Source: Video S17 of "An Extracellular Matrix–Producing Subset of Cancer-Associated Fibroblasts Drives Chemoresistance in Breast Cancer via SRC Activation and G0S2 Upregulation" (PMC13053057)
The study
The authors grow human triple-negative breast cancer cells with or without patient-derived fibroblasts in 3D collagen gel inside microfluidic chips (tumor-on-chip), add chemotherapy, film the cells, and test whether and how one fibroblast type, extracellular matrix-producing myofibroblasts (ECM-myCAFs), affects the cancer cells' response.

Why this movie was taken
It shows the image analysis used to locate both cell types. MDA-MB-231 cancer cells and primary ECM-myCAFs are seeded together at about 3.5 to 1, with 2 µM doxorubicin. The grey image is transmitted light, 5x objective. The colours are computer-drawn: red marks detected cancer cells, blue marks fibroblasts segmented by a neural network. No death marker is described for this overlay. Single panel. The printed clock runs from 0.0 to 24.5 h over 50 frames, about 0.5 h apart; the caption says 72 h, so this file seems to cover only part. Scale bar 100 µm.

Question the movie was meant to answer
Where are the fibroblasts relative to individual cancer cells over time under doxorubicin, and can their contacts, distances and coverage be measured?

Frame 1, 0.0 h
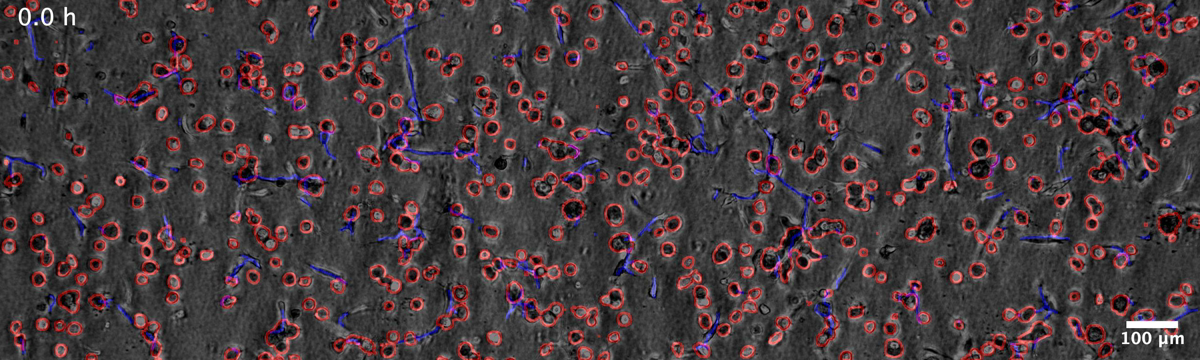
Two human cell types share a 3D collagen gel here: MDA-MB-231 triple-negative breast cancer cells and, at roughly one to every 3.5 of them, primary ECM-myCAFs. In other work, these fibroblasts pull on collagen through actomyosin and integrins, and deposit and remodel matrix; MDA-MB-231 cells are mesenchymal-like and can crawl through such gels. Doxorubicin enters nuclei, intercalates into DNA and traps topoisomerase II on broken strands, so death usually follows damage by many hours. The experiment asks where fibroblasts lie relative to each cancer cell during that delay, a first step toward testing whether contact or proximity alters drug response.

At the start, most cancer cells are compact and rounded, scattered singly or in pairs and small clusters, so few have visibly elongated into the collagen. The fibroblasts already extend thin, sometimes branched processes, which suggests they have gripped the matrix. Some processes run against or between cancer cells, while many cancer cells have no fibroblast beside them, giving a natural range of distances. Overlap in this flat view does not prove contact in depth, and some spindle-shaped cells are unmarked, so fibroblast coverage is probably underestimated. Roundness alone cannot show dying, and no death marker is drawn.

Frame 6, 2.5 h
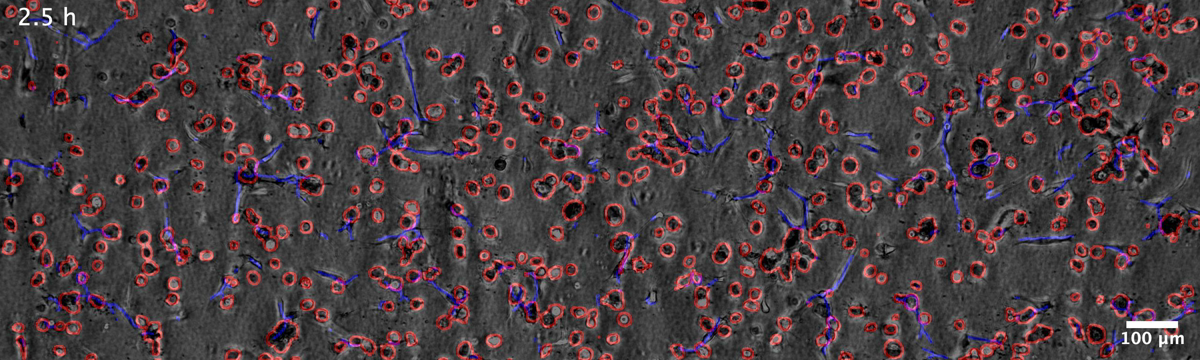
The two populations largely hold their positions over these 2.5 h. Most cancer cells stay compact and keep the same neighbours, with no clear spreading, widespread migration or loss. That is unsurprising so early in doxorubicin exposure: DNA damage may already be building up inside nuclei, but transmitted light cannot show it, and an unchanged outline does not mean a cell has been spared.

The fibroblasts keep their long, branched processes, including the arms leading into the central cancer-cell cluster, so their attachments to collagen are probably stable. They may still be pulling on it, but the fibres are not visible.

Much of the apparent gain or retreat of fibroblast arms is detection flicker. The straight spindle cell beside that cluster is only partly marked at first and more fully marked later, though its body was there throughout. Fibroblast coverage can also be overestimated, not just underestimated as I suggested, because some rounded cells are briefly marked as fibroblast. Lasting proximity is therefore more trustworthy than a contact seen in one frame.

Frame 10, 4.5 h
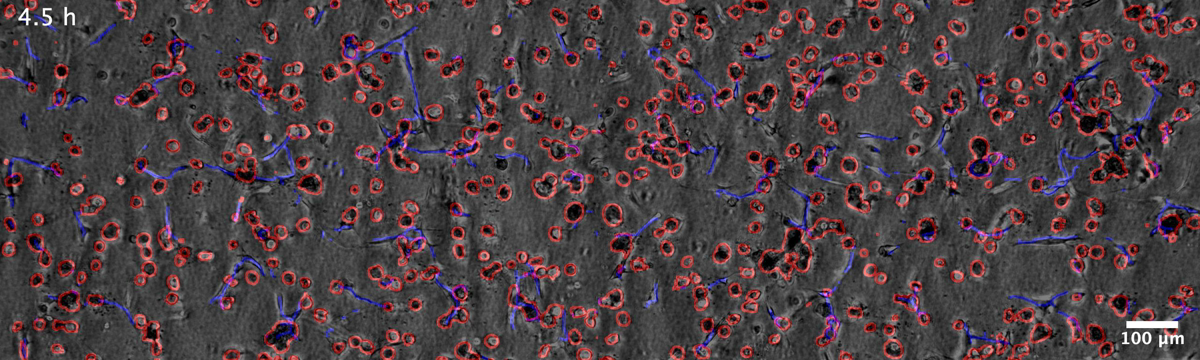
Most fibroblasts stay anchored while remodelling their arms locally, and the cancer cells beside them hardly move. Around the large right-hand cluster, one fibroblast keeps its body and upper process, but its thin leftward arm, about 55 µm long and reaching a cancer cell at 2.5 h, is gone by 3.0 h. The arm vanishes from the transmitted-light image as well as the tracing, so it really let go. A loss this quick fits release of the tip's grip on collagen and elastic or actomyosin recoil, though force is not measured. A thin link between neighbouring clusters is traced more completely by 4.5 h, but a faint strand was visible beforehand, so this is not clear evidence of new growth. The straight spindle fibroblast below stays put and starts to fork at one end.

A few cancer cells change shape: one near this cluster becomes irregular and lobed, and another gains a small rounded body alongside it. These could be blebs, which occur in both living and dying cells, or overlapping neighbours. Most cells remain compact and in place. Their median outlined area is about 4% below the start, too little to read as a drug effect, so no widespread death or dispersal is visible.

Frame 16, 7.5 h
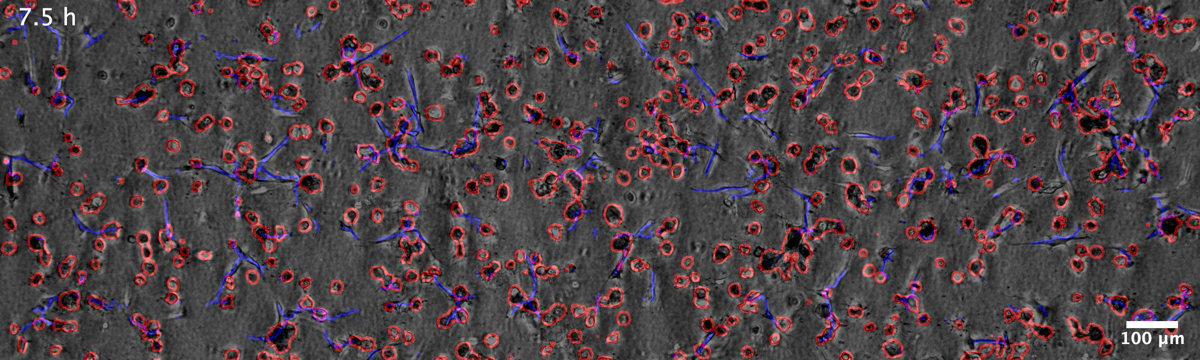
Fibroblasts remodel their ends while their bodies stay anchored, so the contacts a cancer cell might have can change without either cell migrating. The long spindle fibroblast among the right-hand cancer cells keeps its left tip and axis, but its other end, an unbranched tip earlier, grows into a fork. By about 5.5 h one thin arm, roughly 40 µm long, approaches a rounded cancer cell above, meets it by 6.5 h and stays there. A shorter arm reaches toward a cancer cell below over the same hours, then shrinks back to a stub by 7.0 h. Both changes show in transmitted light although the tracing catches them only intermittently. Actin-driven protrusion fits this: one arm probably found a grip and was kept, the other was withdrawn. Whether either arm touches a cancer cell in depth is unclear.

The branched fibroblast below loses most of its tracing, yet its dark body and thin arms remain: detection fails here, not the cell.

Nearby cancer cells hold position; one gains a more irregular outline, possibly from cortical blebbing. Across the population the median outlined area is about 6% smaller than at the start and fragmentation is not widespread, so any doxorubicin effect on cell shape is still slight.

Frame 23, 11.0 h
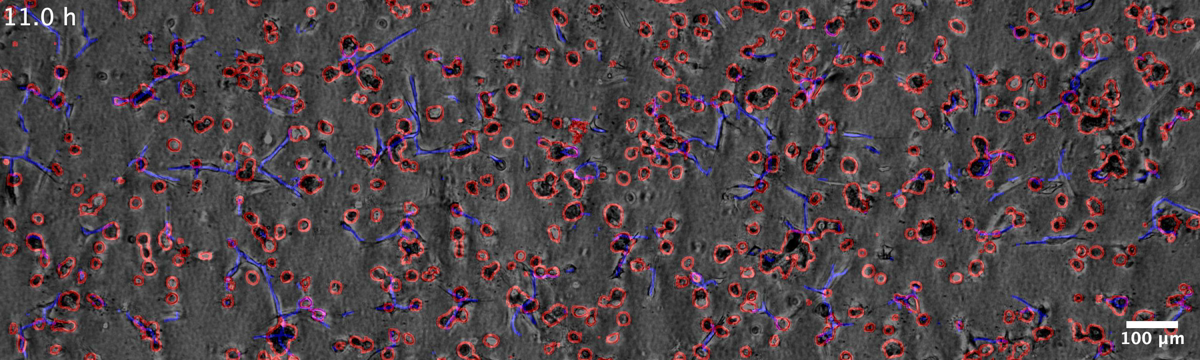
Some fibroblasts are now crawling through the gel rather than only reshaping their ends. The straight spindle beside the central cancer-cell cluster shifts upward by about 40 µm. Its upper end nears a short strand hanging below a cancer-cell pair by 9.0 h and joins it by 10.0 h; meanwhile its lower end thins to a thread and is almost gone by 10.5 h. That order, front extension then rear withdrawal, fits mesenchymal migration: actin pushes the front, integrins grip collagen, and myosin probably pulls the rear free.

Meanwhile, a fibroblast arm grows out of the cluster toward the spindle's former lower end. Below, the long horizontal fibroblast withdraws its left tail toward a cancer cell, and a long diagonal arm above is largely lost, so fibroblast reach is redistributed rather than simply increased.

The cancer cells largely hold position, so it is the fibroblasts that change distances and possible contacts. The cancer cells are getting smaller, however: their median outlined area is about 8% below the start, and over two in five have lost more than a tenth. A few look rougher, perhaps blebbing, but widespread fragmentation is still not evident.

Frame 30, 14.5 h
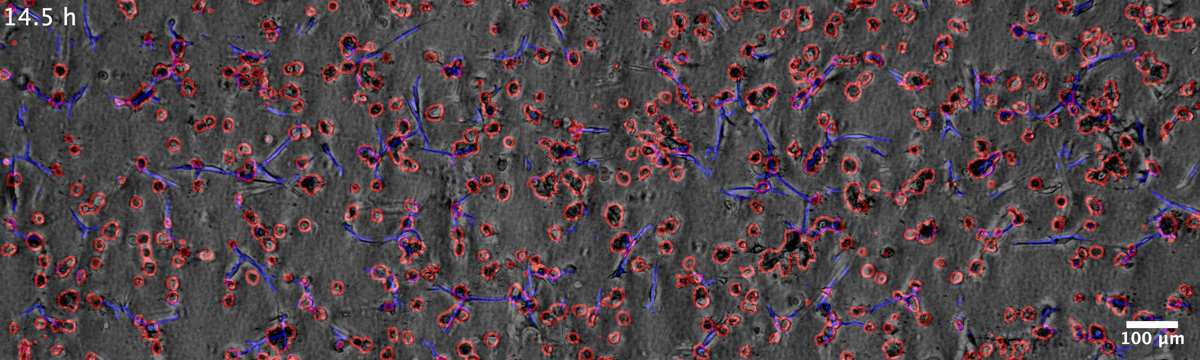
Fibroblasts keep rearranging their reach around nearly stationary cancer cells. Below a cancer-cell cluster near the right end, a pale diagonal strand is still visible at 11.5 h, faint at 12.0 h and no longer seen at 12.5 h. A V-shaped fibroblast remains there; the limb nearest the cluster was already present, and the limb pointing toward a neighbouring cancer cell becomes distinct as the strand fades. Loss of grip on collagen followed by actomyosin contraction would explain this, but so would the strand, perhaps another cell's arm, leaving the focal plane. At 14.5 h the V is hardly traced although its body is still visible, so that cell has not left.

Other changes are slower. Nearby, a fibroblast running past a cancer cell modestly extends its lower arm toward the next one. In the lower middle, a fibroblast arm lengthens by roughly 30 µm, closing most of the gap between separate cancer-cell groups; it grows in transmitted light, not just in the tracing. Protrusion and retraction thus redistribute possible contacts, though touch in depth remains unproven.

The cancer cells neither disperse nor fragment widely, but they are shrinking: half have now lost more than a tenth of their outlined area. Doxorubicin is a plausible cause.

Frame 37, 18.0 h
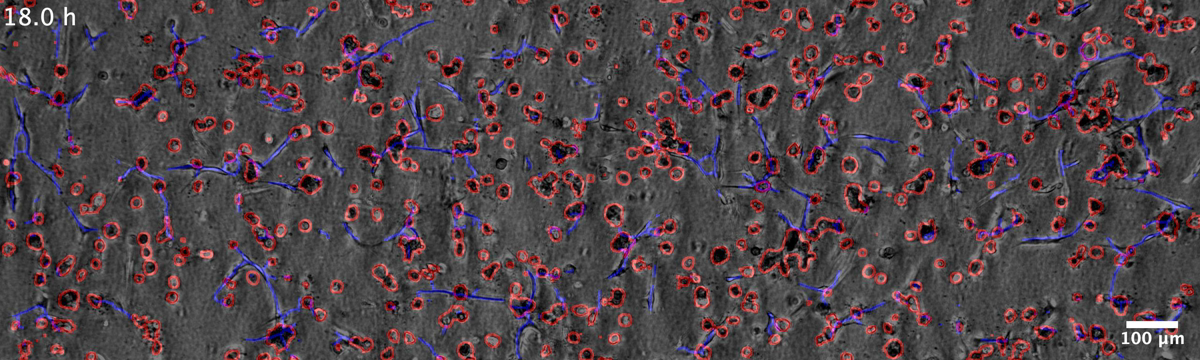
The spindle fibroblast beside the central cancer-cell cluster is crawling again, apparently reversing the upward move seen earlier. Its lower, forked end pushes down from about 16.0 h and reaches well below the cluster by 17.5 h, while its upper end still meets a cancer-cell pair. By 18.0 h that upper link is gone, leaving the cell lower. Slow protrusion then quick rear release fits actin-driven advance followed by myosin contraction breaking old collagen grips. Its lower part now meets the arm from the cluster, although these cells may only cross in depth.

Above, another fibroblast extends a curved arm toward the cancer-cell pair by 17.0 h, reaching it by 17.5 h, so one possible contact appears as another is lost. The left limbs of the horizontal fibroblast below are traced less, but a thin dark strand remains, so full retraction is unproven.

Cancer cells mostly stay in place without widespread fragmentation, so their fibroblast neighbours change over hours. They do go on shrinking, to a median outlined area about 11% below the start, which is gradual and spread across the field rather than a wave of abrupt collapse.

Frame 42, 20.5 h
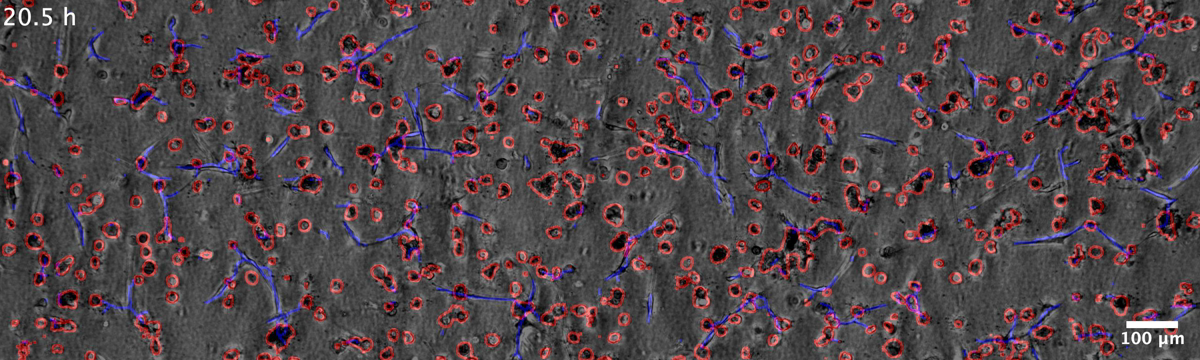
The fibroblast arm leading out of the central cancer-cell cluster continues to probe the gel. Where it meets the spindle fibroblast, a ruffled, fan-like tip moves roughly 40 µm further from the cluster, mostly by 19.5 h, and is still there at 20.5 h. Continued actin-driven protrusion would explain this. As the tip advances, a dark horizontal process that had joined this meeting point to a cancer cell comes free of the cancer cell by 19.0 h, shortens toward the meeting point and is gone by 20.0 h. This looks like rear release, so one possible contact is lost within about an hour; the advancing tip could belong to that cell, to the arm or to the spindle.

Near the right end, a fibroblast loses much of its traced sideways arm between 19.0 and 19.5 h, but its dark body and strand remain in transmitted light, so this is probably lost detection. The arched fibroblast above keeps its span and shows a short upward spur from 19.0 h, probably a new side protrusion.

Cancer cells still hold position without widespread fragmentation, but their median outlined area is now about 14% below the start, so they are changing in size even though not in place.

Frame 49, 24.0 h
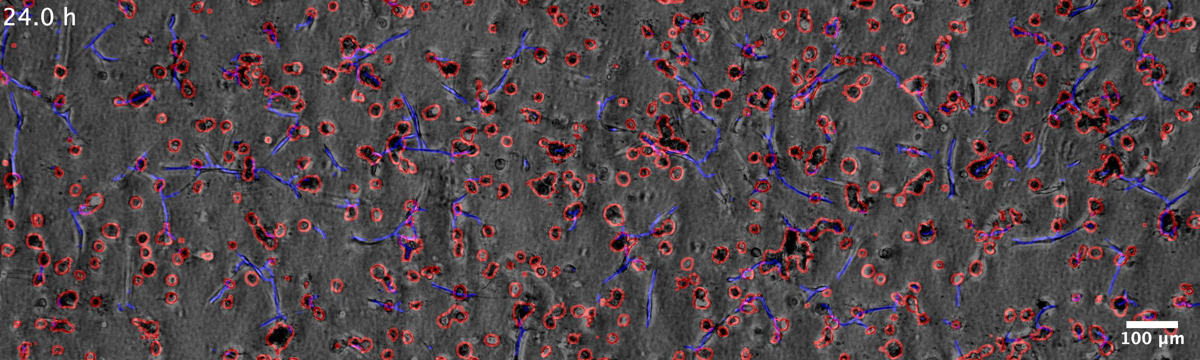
Fibroblasts are still trading one set of neighbours for another. The spindle beside the central cancer-cell cluster turns upward once more: it withdraws its lower end by 21.5 h, sends a thin process up to a cancer cell by 22.0 h and puts out a second arm on the other side. By 23.5 h its body has left its old track and the process at the cancer cell is shortening. It may have followed either arm, or moved out of focus.

Near the right end, two fibroblast arms meet at a single cancer cell, from one bent fibroblast or from two. From 23.0 h the right-hand arm thins at the cancer cell to a faint thread, so it is probably letting go, while the left arm persists and its tip starts to pass the cell.

Further left, a strand about 80 µm long between two cancer-cell clusters becomes traced, but it was already visible in transmitted light, so this is new recognition rather than growth. Similarly, the advanced tip below the central cluster loses tracing while pale strands remain.

Cancer cells mostly hold position without widespread fragmentation, but their median outlined area is about 18% below the start. A day into filming, doxorubicin has not visibly stopped fibroblast remodelling; cancer-cell survival itself cannot be read from outlines.

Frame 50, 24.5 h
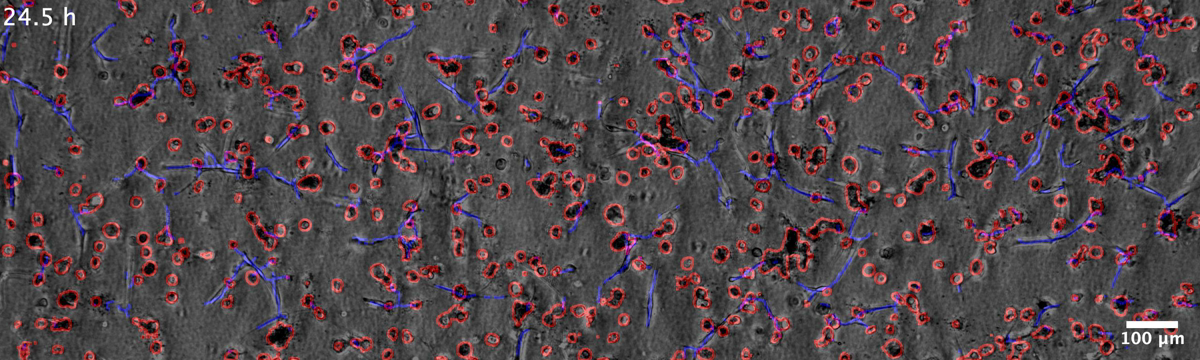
Neither population clearly moves in this last half hour; what changes is mostly which parts of the fibroblasts are recognised. Below the central cancer-cell cluster, the long arm is traced again out to its far end, where pale strands had remained, so the loss I noted at 24.0 h was missed detection, not retraction. Near the right end, an upright spindle fibroblast goes from almost unmarked to well traced, though its body was already there.

Two apparent new links appear nearby. One joins a looped fibroblast to an arm beside a cancer-cell cluster, but the two already lay side by side at 24.0 h, so this is not new growth. The other joins a horizontal fibroblast to an upright one across a short gap; protrusion could close it, but one frame cannot separate that from flicker or crossing at different depths.

The cancer cells keep their places, and over 24.5 h fibroblast arms changed possible contacts far more than cancer-cell movement did. The cancer cells did not keep their size: median outlined area ends about 20% below the start, and nearly three-quarters have lost more than a tenth. Such slow, widespread shrinkage fits doxorubicin stress but is not itself proof of death, which needs a death marker.

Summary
ECM-myCAFs and MDA-MB-231 cancer cells share a collagen gel; the fibroblasts move, while the cancer cells stay put and slowly shrink. In other work, fibroblasts advance by actin protrusion, grip collagen through integrins and pull their rear free with myosin; the shape changes here fit that cycle, although neither force nor fibres are visible. Early on most fibroblasts stayed anchored and altered only their arms: one lost a 55 µm arm between 2.5 and 3.0 h, and another grew a fork whose arm met a cancer cell by 6.5 h. From 7.5 to 11.0 h a spindle fibroblast beside the central cancer-cell cluster crawled upward by about 40 µm, joining a strand below a cancer-cell pair and losing its lower end. From 16.0 to 18.0 h it moved back down and gave up that link; from 21.0 h it turned upward again and had left its track by 23.5 h. Cancer cells moved a median of only 4 µm, but the median outlined area of 151 tracked cells fell 10% by 14.5 h and 20% by 24.5 h. Several clusters also became darker and more ragged; rough, blebbed edges appear in untreated cells too, so they are not specific to the drug.

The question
The movie answers the locating part well. Apparent contacts, flat distances and coverage can be measured: the median gap from a tracked cancer cell to the nearest marked fibroblast fell from about 39 to 24 µm, the share within 20 µm rose from 27 to 46%, and about a third of cells changed between near and far. Part of that gain may be better recognition, because fibroblast tracing drops out while bodies remain (7.5, 14.5 and 24.0 h), some rounded cells are marked as fibroblasts, and an apparent new link at 23.0 h was an old strand. True contact in depth is unproven. The shrinkage is probably a doxorubicin effect: in the study's other films, measured the same way over 24 h, cancer cells kept their area without drug (ratio 1.00 with fibroblasts, 1.03 alone) but lost about a quarter with it (0.78 with, 0.75 alone), one field each. Within this movie, cells near fibroblasts shrank as much as those far away. Survival cannot be read without a death marker, and 24.5 h may be too short: in a similar chip, 1 µM doxorubicin left MDA-MB-231 death at its basal rate for about 20 h before it rose (PMC8034728).

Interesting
First, the central spindle fibroblast went up, down and up again along nearly one axis (7.5–11.0, 16.0–18.0 and 21.0–23.5 h). It may be following a collagen track that it made itself; in other work single cells align fibres that then guide them (PMC8956187). I am fairly sure of the first two moves, less of the third, and unsure of the cause; fibre imaging with cell tracking, with and without myosin inhibition, would test it.

Second, cancer cells shrank steadily across the whole field, regardless of fibroblast distance. Apoptotic volume loss through ion channels can precede caspase activity (PMC3901126), but that begins within hours of an apoptotic stimulus, so slow loss under drug stress is equally possible. I am sure of the shrinkage and unsure of its meaning; following single cells to a caspase signal would show whether early shrinkers die first, and whether fibroblasts act after shrinkage begins.

Third, most cancer cells stayed rounded and hardly moved, although MDA-MB-231 cells often elongate and crawl in collagen. Doxorubicin is probably not the reason, because untreated cells in the study's other films also stay mostly round and move little over 24 h. The gel may confine them, or they may need longer to spread; varying collagen density or adding matrix-degrading enzyme would tell.

